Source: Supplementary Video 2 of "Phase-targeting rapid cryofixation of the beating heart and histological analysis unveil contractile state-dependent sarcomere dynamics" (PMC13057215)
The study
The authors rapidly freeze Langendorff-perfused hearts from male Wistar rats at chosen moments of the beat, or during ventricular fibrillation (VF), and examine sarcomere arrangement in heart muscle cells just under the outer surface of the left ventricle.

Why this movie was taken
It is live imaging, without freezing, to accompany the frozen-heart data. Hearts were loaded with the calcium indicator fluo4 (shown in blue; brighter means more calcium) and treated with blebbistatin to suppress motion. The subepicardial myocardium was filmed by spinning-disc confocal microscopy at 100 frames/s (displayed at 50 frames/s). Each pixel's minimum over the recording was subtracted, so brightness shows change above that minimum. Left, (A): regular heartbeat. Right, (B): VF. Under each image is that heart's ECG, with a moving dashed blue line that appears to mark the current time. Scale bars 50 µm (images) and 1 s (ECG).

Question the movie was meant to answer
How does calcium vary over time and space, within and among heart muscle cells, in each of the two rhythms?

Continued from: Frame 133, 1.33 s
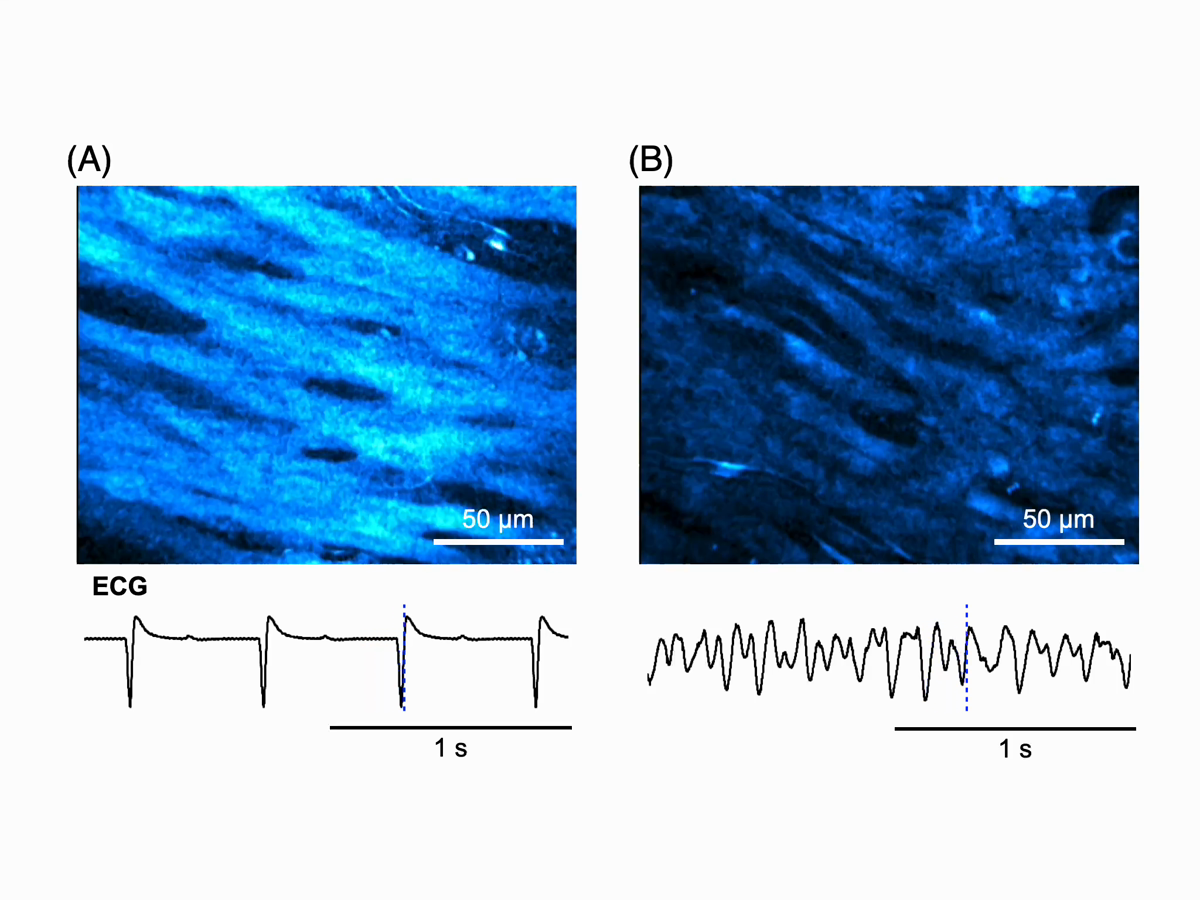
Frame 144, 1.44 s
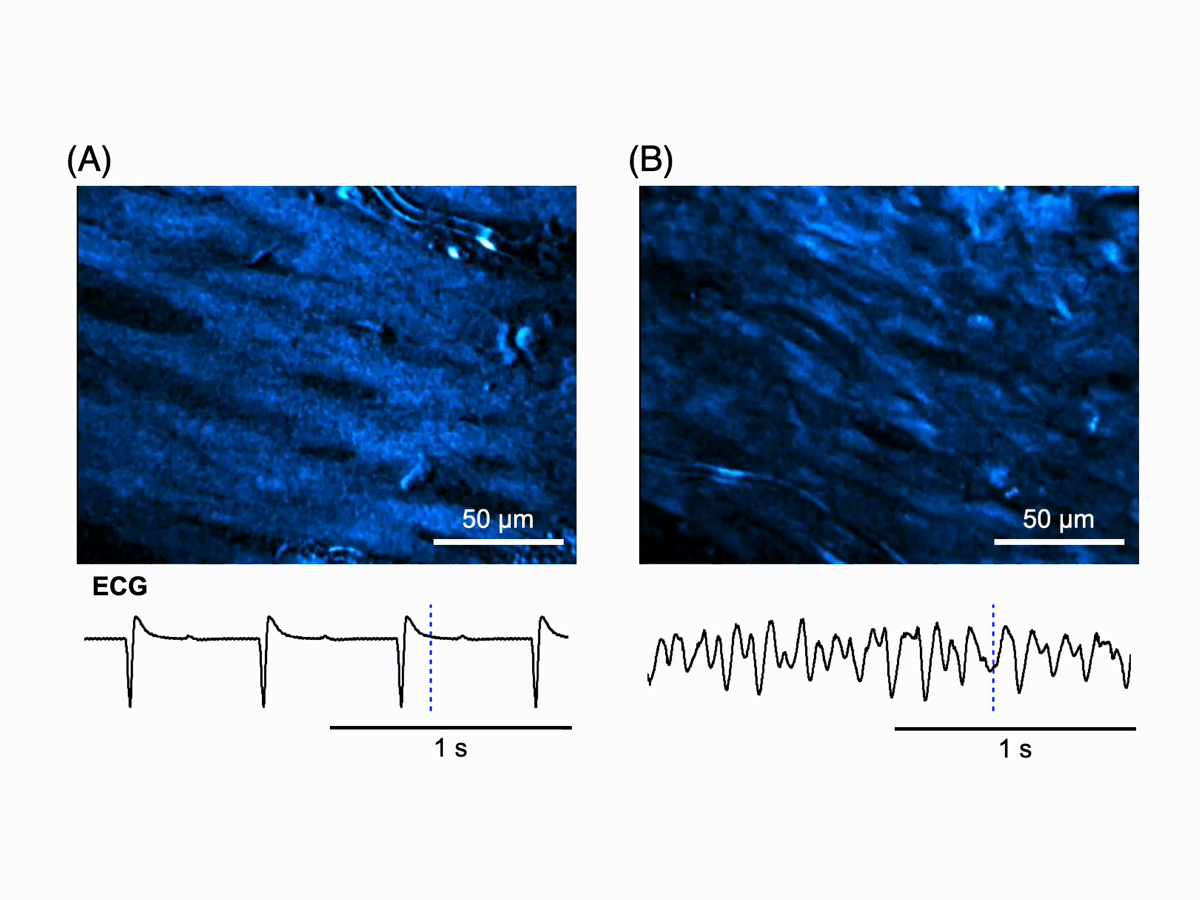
The fibrillating myocytes complete a fairly strong calcium release and then a very small one. Fluo4 reaches its peak by 1.34 s, with a rise over nearly the whole field, and stays high until about 1.37 s, brightest in the upper-right tissue. As it falls, much of the field shows narrow bright strips between dark ones. The tissue shifts by 3-4 µm over this time, so movement probably sharpens some strips. A slight rise at 1.41 s, mostly in the upper tissue, comes one 0.07 s cycle after the last upstroke. Partly refractory ryanodine receptors or an incompletely refilled sarcoplasmic reticulum could limit it. By 1.44 s calcium is low but patchy, probably because SERCA is clearing it before the next activation.

The regularly beating myocytes clear their third transient together, with no second release. Fluo4 stays near its peak until about 1.35 s, then falls smoothly but remains raised at 1.44 s as the T wave ends. The spindles lose contrast mainly because surrounding calcium falls, so fading contrast explains the earlier blending better than slow nuclear calcium. The ring and vessel-like lines sharpen again at this phase, supporting a small, repeatable residual contraction.

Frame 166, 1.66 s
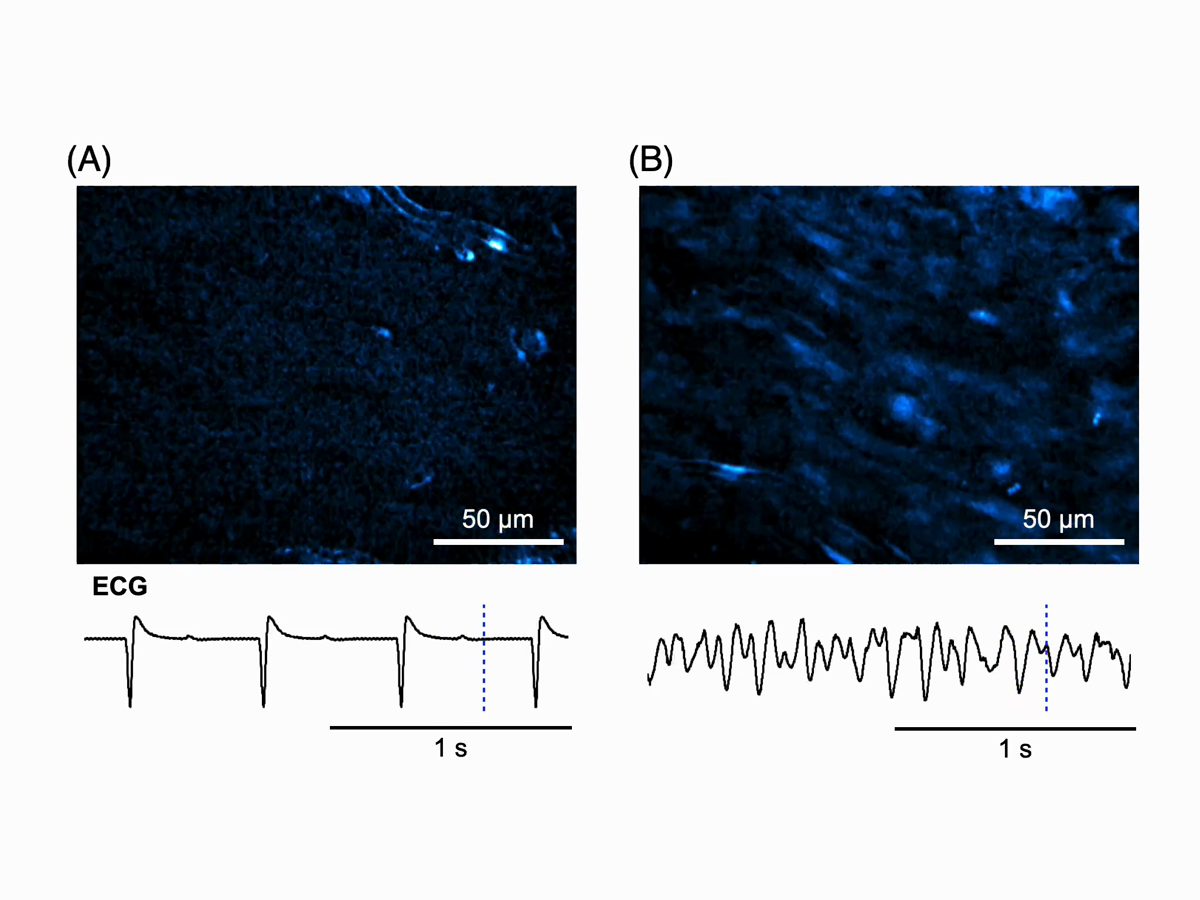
The fibrillating myocytes fire another fairly strong calcium release, top it up with a smaller one, then manage only a weak one, again about 0.07 s apart. Fluo4 is high along whole cells by 1.47-1.48 s, falls partly, and rises again at 1.54 s, mostly toward the right-hand tissue, which prolongs the raised calcium. It falls by 1.59 s, rises weakly at 1.61 s, and is very low by 1.66 s. The strong release follows the very small one at 1.41 s, and two shrinking releases follow it, much as after 0.91 s. This fits sarcoplasmic reticulum stores refilling during weak releases and being drained by strong ones, although action potential shape could do the same. A compact area about 9 µm across, mid-field, brightens with the weak release and stays bright as its surroundings fall, perhaps a slowly clearing nucleus or tissue moving into focus.

The regularly beating myocytes clear their third transient together, near baseline by about 1.55 s, and rest. The small ECG bump again triggers no calcium rise.

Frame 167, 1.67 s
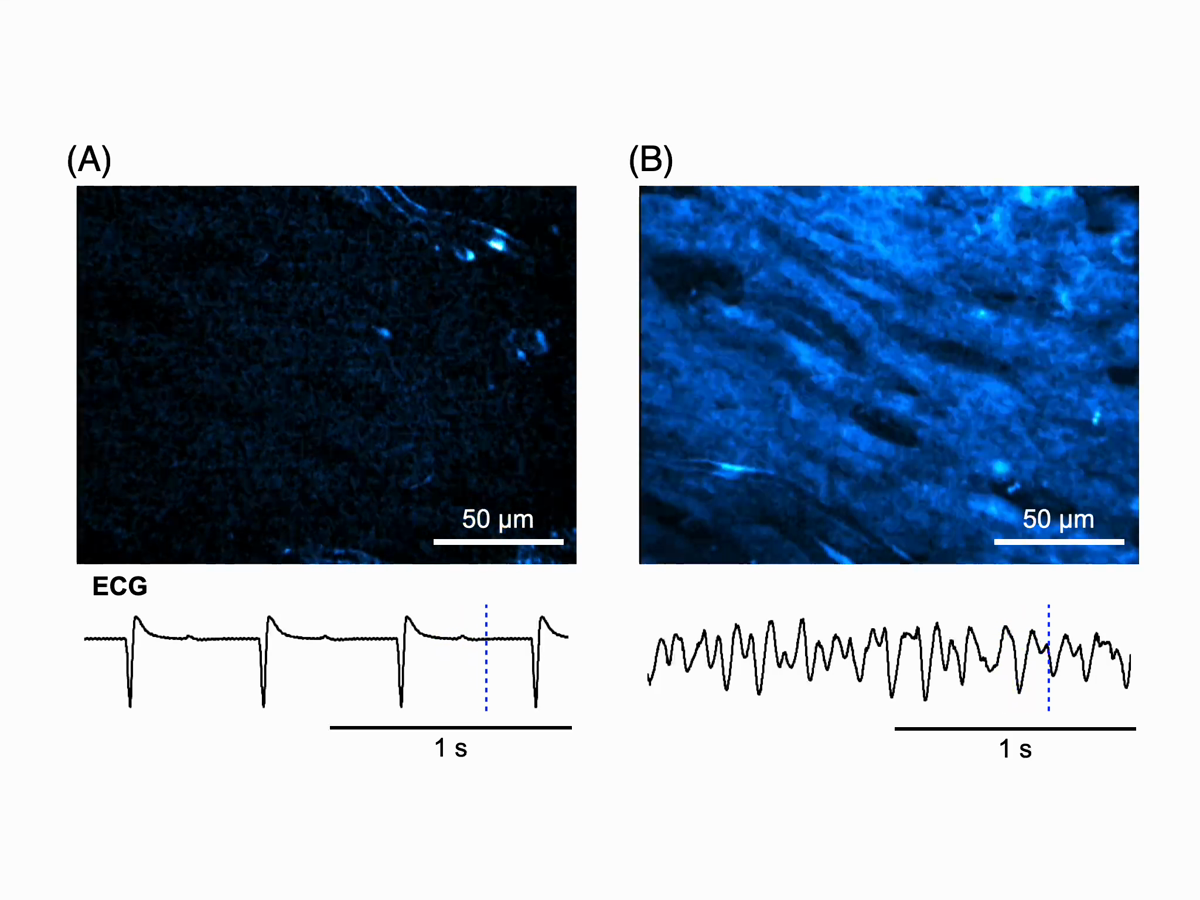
The fibrillating myocytes fire a strong, nearly simultaneous calcium release. Fluo4 jumps from very low to high within one 10 ms frame, along whole cells and across most of the field. As in earlier strong upstrokes, this fits an action potential crossing the field too fast to show a clear front. The upper tissue is brightest, while the lower-left strips and several spindles remain dim. The release comes about 0.07 s after the weak one at 1.60-1.61 s, so no longer pause preceded it, and about 0.2 s after the last strong one. A strong release following weak ones again fits refilled sarcoplasmic reticulum stores; more complete ryanodine receptor recovery after weak activation would also fit.

The compact mid-field area keeps its brightness but stands out less, because the cells around it now fill with calcium. The dark spindle beside it, about 25-30 µm long, was already there and becomes sharper by contrast. A nucleus that cleared slowly would behave this way.

The regularly beating heart stays in diastole, about 0.2 s before its fourth QRS, with no calcium release.

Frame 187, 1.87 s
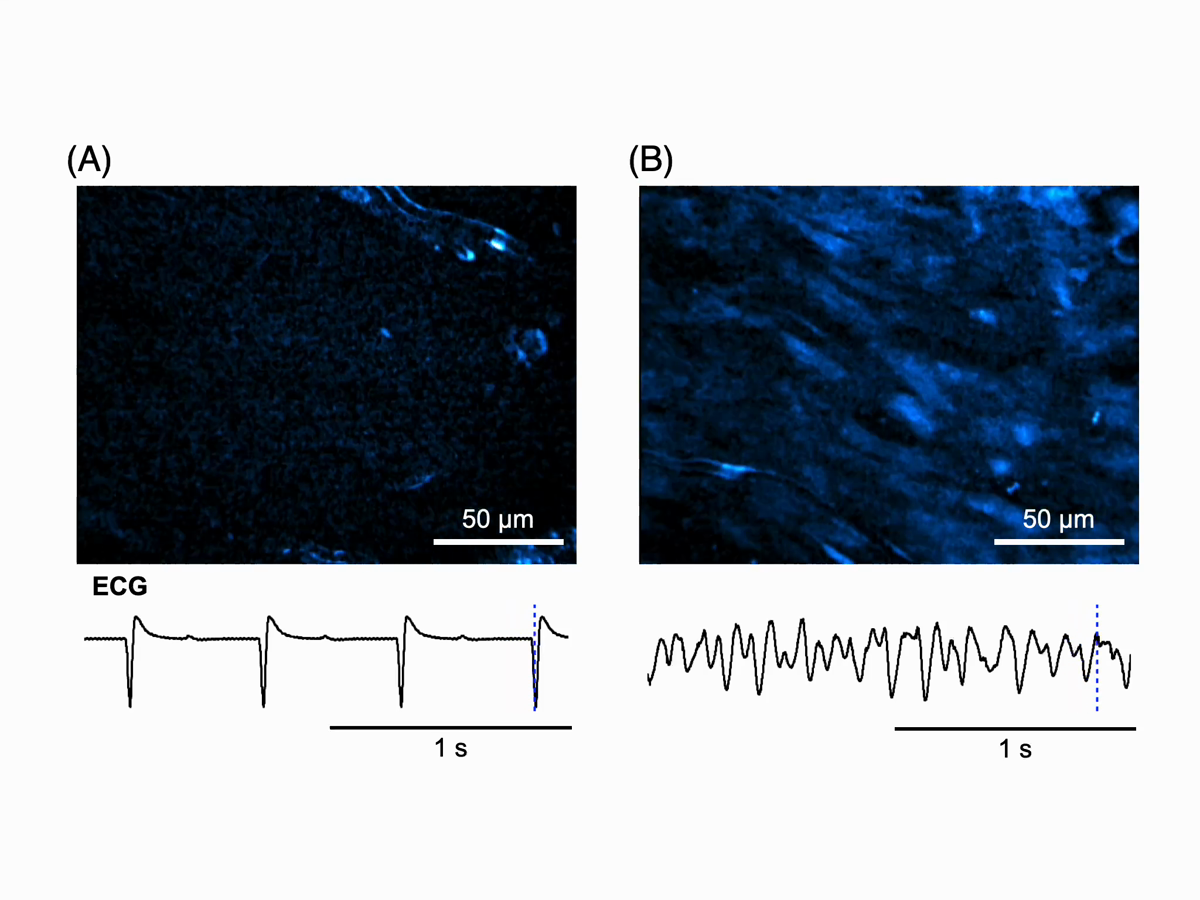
The fibrillating myocytes complete a strong calcium transient, clear it, then manage only a weak release. Fluo4 is highest near 1.70 s, still raised along whole cells at 1.74 s, where the decline slows briefly, and low by 1.79 s. It then rises weakly at 1.80-1.81 s and fades again to 1.86 s, with a first hint of renewed rise at 1.87 s. The weak release looks patchy, but with tissue movement allowed for, calcium rises over nearly the whole field, so most cells probably took part and each released little. It comes about 0.14 s after the strong upstroke, two activation cycles, and after thorough clearance, so short recovery alone cannot explain its size; the slowed decline at 1.74 s may be a near-failed release in between. A depleted sarcoplasmic reticulum or weak electrical activation could explain it.

The tissue shifts by about 6 µm after the strong release and hardly at all after the weak one. The compact mid-field bright area fades during that shift and is visible again once the tissue has returned, so movement affects whether it is seen.

The regularly beating heart rested throughout and has just reached its fourth QRS; its myocytes remain at minimum calcium, since release follows slightly later in each beat.

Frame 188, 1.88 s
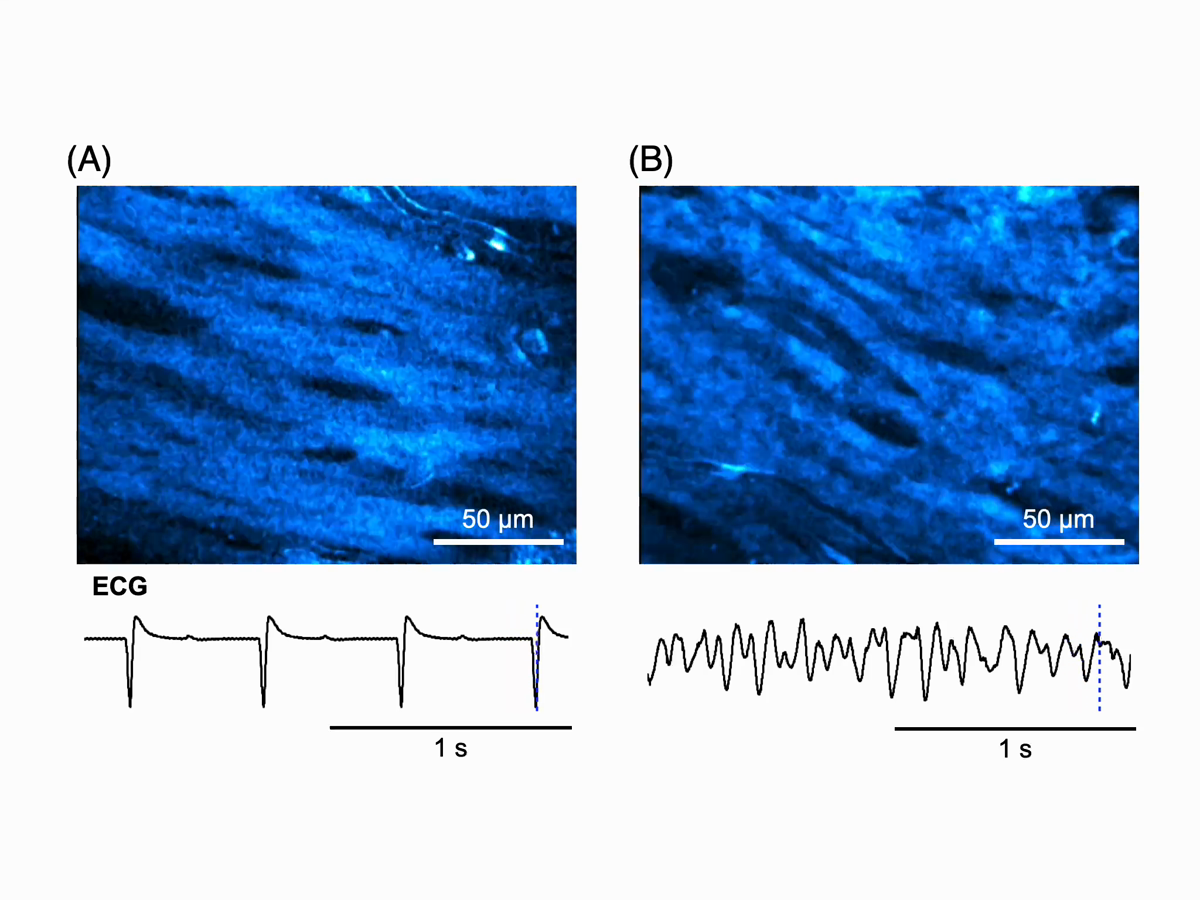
Both hearts happen to release calcium in the same frame, each driven by its own electrical activity. The regularly beating myocytes go from minimum to clearly raised calcium within one 10 ms frame, just after the fourth QRS trough. The level lies between the weak first frame and the full second frame of earlier beats, so the camera probably caught this upstroke partway. Release again fills whole cell lengths throughout the tissue with no clear front, fitting full recovery during diastole, and the same spindles stay dim.

The fibrillating myocytes also jump to high calcium across most of the field. This strong release comes about 0.07 s after the weak one at 1.80-1.81 s and 0.21 s after the last strong upstroke, again fitting refilled sarcoplasmic reticulum stores or recovered ryanodine receptors. Locally, its onset is nearly as synchronous as the regular beat's; what differs is the fast rate, the incomplete rest and the changing size of release from one activation to the next.

The compact mid-field bright area keeps its brightness and again stands out less because its surroundings fill with calcium, as at 1.67 s.

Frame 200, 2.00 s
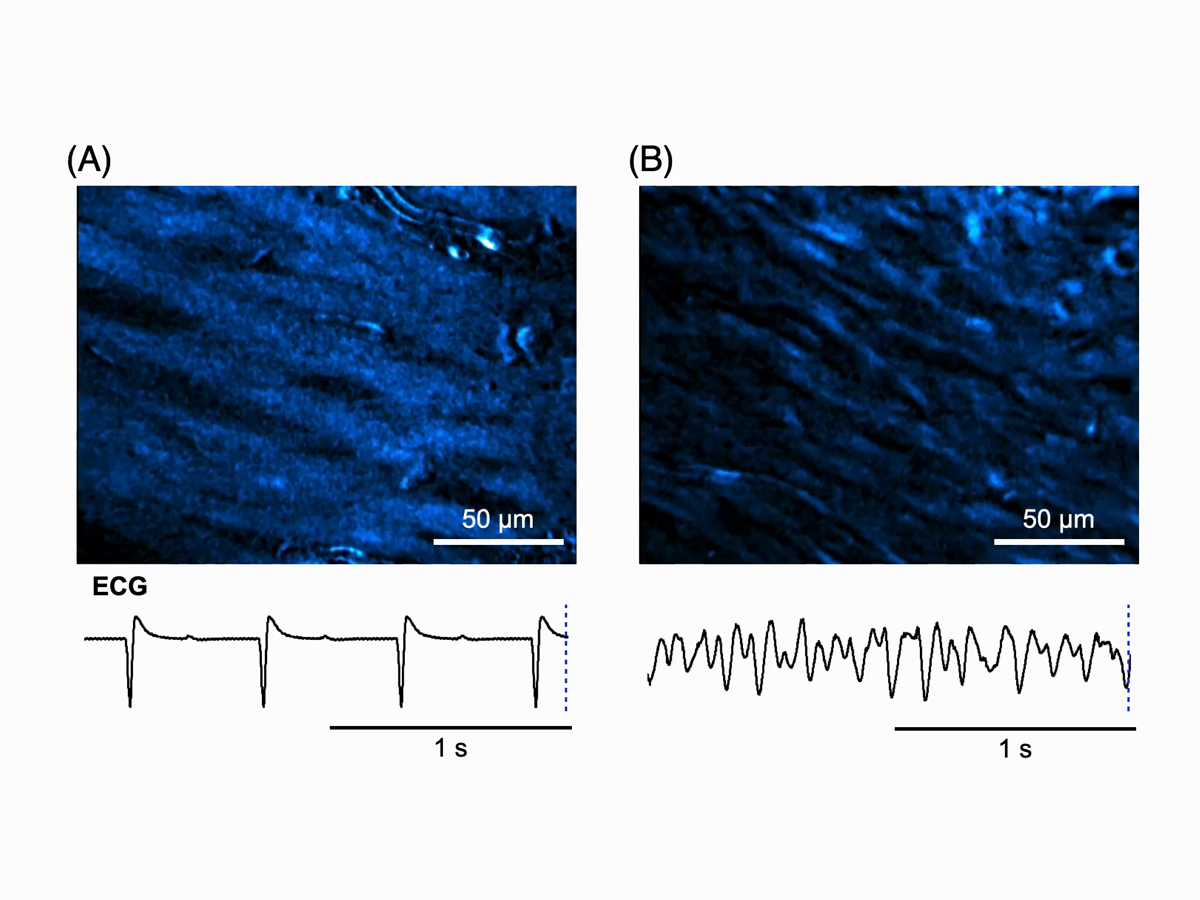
The two hearts clear transients that began together, and the fibrillating myocytes return to their minimum first. Fluo4 peaks near 1.89-1.90 s in both and falls to about half in a similar 70 ms. The regular beat then fades smoothly across all cells, with over a quarter of its rise left at 2.00 s, late in its T wave. The fibrillating cells slow their decline briefly near 1.96 s, about one activation cycle after the upstroke, then drop steeply and are low by 2.00 s except for patches in the upper-right tissue. Shorter action potentials or rate-accelerated SERCA could explain this, but the minimum in VF may itself be an elevated calcium level, so faster return need not mean fuller clearance.

After the VF peak, the tissue shifts by about 10 µm, most at 1.94 s, some 40 ms after calcium peaks, and dark strips between cells sharpen. The largest shifts in the recording follow the largest releases, which suggests residual contraction, so some late patchiness is probably movement. Across the recording, VF activates this tissue at a nearly regular 14-15 per second and usually most of the field at once, but the size of each release varies widely, unlike the repeatable regular beats.

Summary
In ventricular myocytes, an action potential normally opens L-type calcium channels, triggering ryanodine receptors to release calcium from the sarcoplasmic reticulum. SERCA and sodium-calcium exchange then remove it. Fluo4 shows this cycle in two hearts while blebbistatin reduces, but does not abolish, contraction.

The regularly beating myocytes stay near minimum calcium until each QRS, then release it throughout the field within about 20 ms, near 0.20, 0.75, 1.33 and 1.88 s. Each of the three completed transients falls to half in 70-80 ms and clears over roughly a quarter second, outlasting the T wave, and is followed by rest. The fourth is still clearing at 2.00 s.

The fibrillating myocytes release calcium on a fast, nearly regular cycle of about 0.07 s, 14-15 per second. Their ECG has a component at the same rate, and rat VF elsewhere is similarly fast, about 17 Hz in control hearts (PMC3688953). What varies is release size. Strong releases occur near 0.02, 0.58, 1.15, 1.67 and 1.88 s, modest or weak ones near 0.17, 0.37, 1.27, 1.61 and 1.81 s, and barely detectable ones near 0.50, 0.65 and 1.20 s. Calcium often rises again before clearing, but shared lows occur near 0.14, 0.55, 1.25, 1.66 and 1.86 s.

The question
The movie answers this partly. In regular rhythm the answer is clear: calcium rises along whole cells and among neighbours almost together, then falls smoothly to shared rest. In VF, timing is close to regular while amplitude changes from one activation to the next. Locally, neighbours are still largely synchronous. After allowing for tissue movement, strong and most moderate releases raise calcium over 95% or more of the field, and so do the weak ones at 0.37 and 1.81 s. Most are scaled versions of nearly the same spatial pattern; the smallest are less even (0.30, 1.41, 1.54 s).

Some VF upstrokes are slightly ahead at one end of the field (0.22, 1.33, 1.80 s) and one at the other (0.91 s), suggesting waves that take a few milliseconds to cross and change direction. At 100 frames/s this is only a hint.

Variation within single VF cells is unresolved, because cell borders are unclear and movement can mimic partial release. One field of about 190 µm per heart cannot show tissue-wide synchrony, and minimum subtraction hides resting calcium, which may be elevated in VF.

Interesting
1. VF release size changes although activation spacing hardly does. Rises tend to be small after large ones: strong and barely detectable releases alternate at 0.45-0.72 s, and shrinking runs appear at 0.92-1.07 and 1.48-1.61 s. In a rat myocyte model, release sites that fired are less likely to fire next beat because their local stores have not refilled, with weaker electrical triggering also contributing (PMC8539281). That could apply here, but the movie measures neither. I am fairly sure of the pattern and unsure of the cause. Simultaneous voltage and calcium imaging, with caffeine or a reticulum calcium sensor to assess stores, would test it.

2. The upper-right part of the VF field stays brighter throughout, at high and low calcium alike. The near-constant pattern favours dye loading or focal depth over stronger release there, with moderate confidence. Ratiometric imaging of the same cells during pacing and VF would separate these.

3. Both hearts still move despite blebbistatin. The regular heart shifts by 2-3 µm about 80 ms after calcium peaks. The VF tissue shifts by up to 10 µm, some 30-40 ms after large peaks and hardly at all after weak releases. Residual contraction that follows calcium is likely, so in VF too the strong releases may produce most of the force. I am sure the tissue moves and fairly sure why. Imaging a calcium-insensitive membrane dye at higher blebbistatin doses would test this.

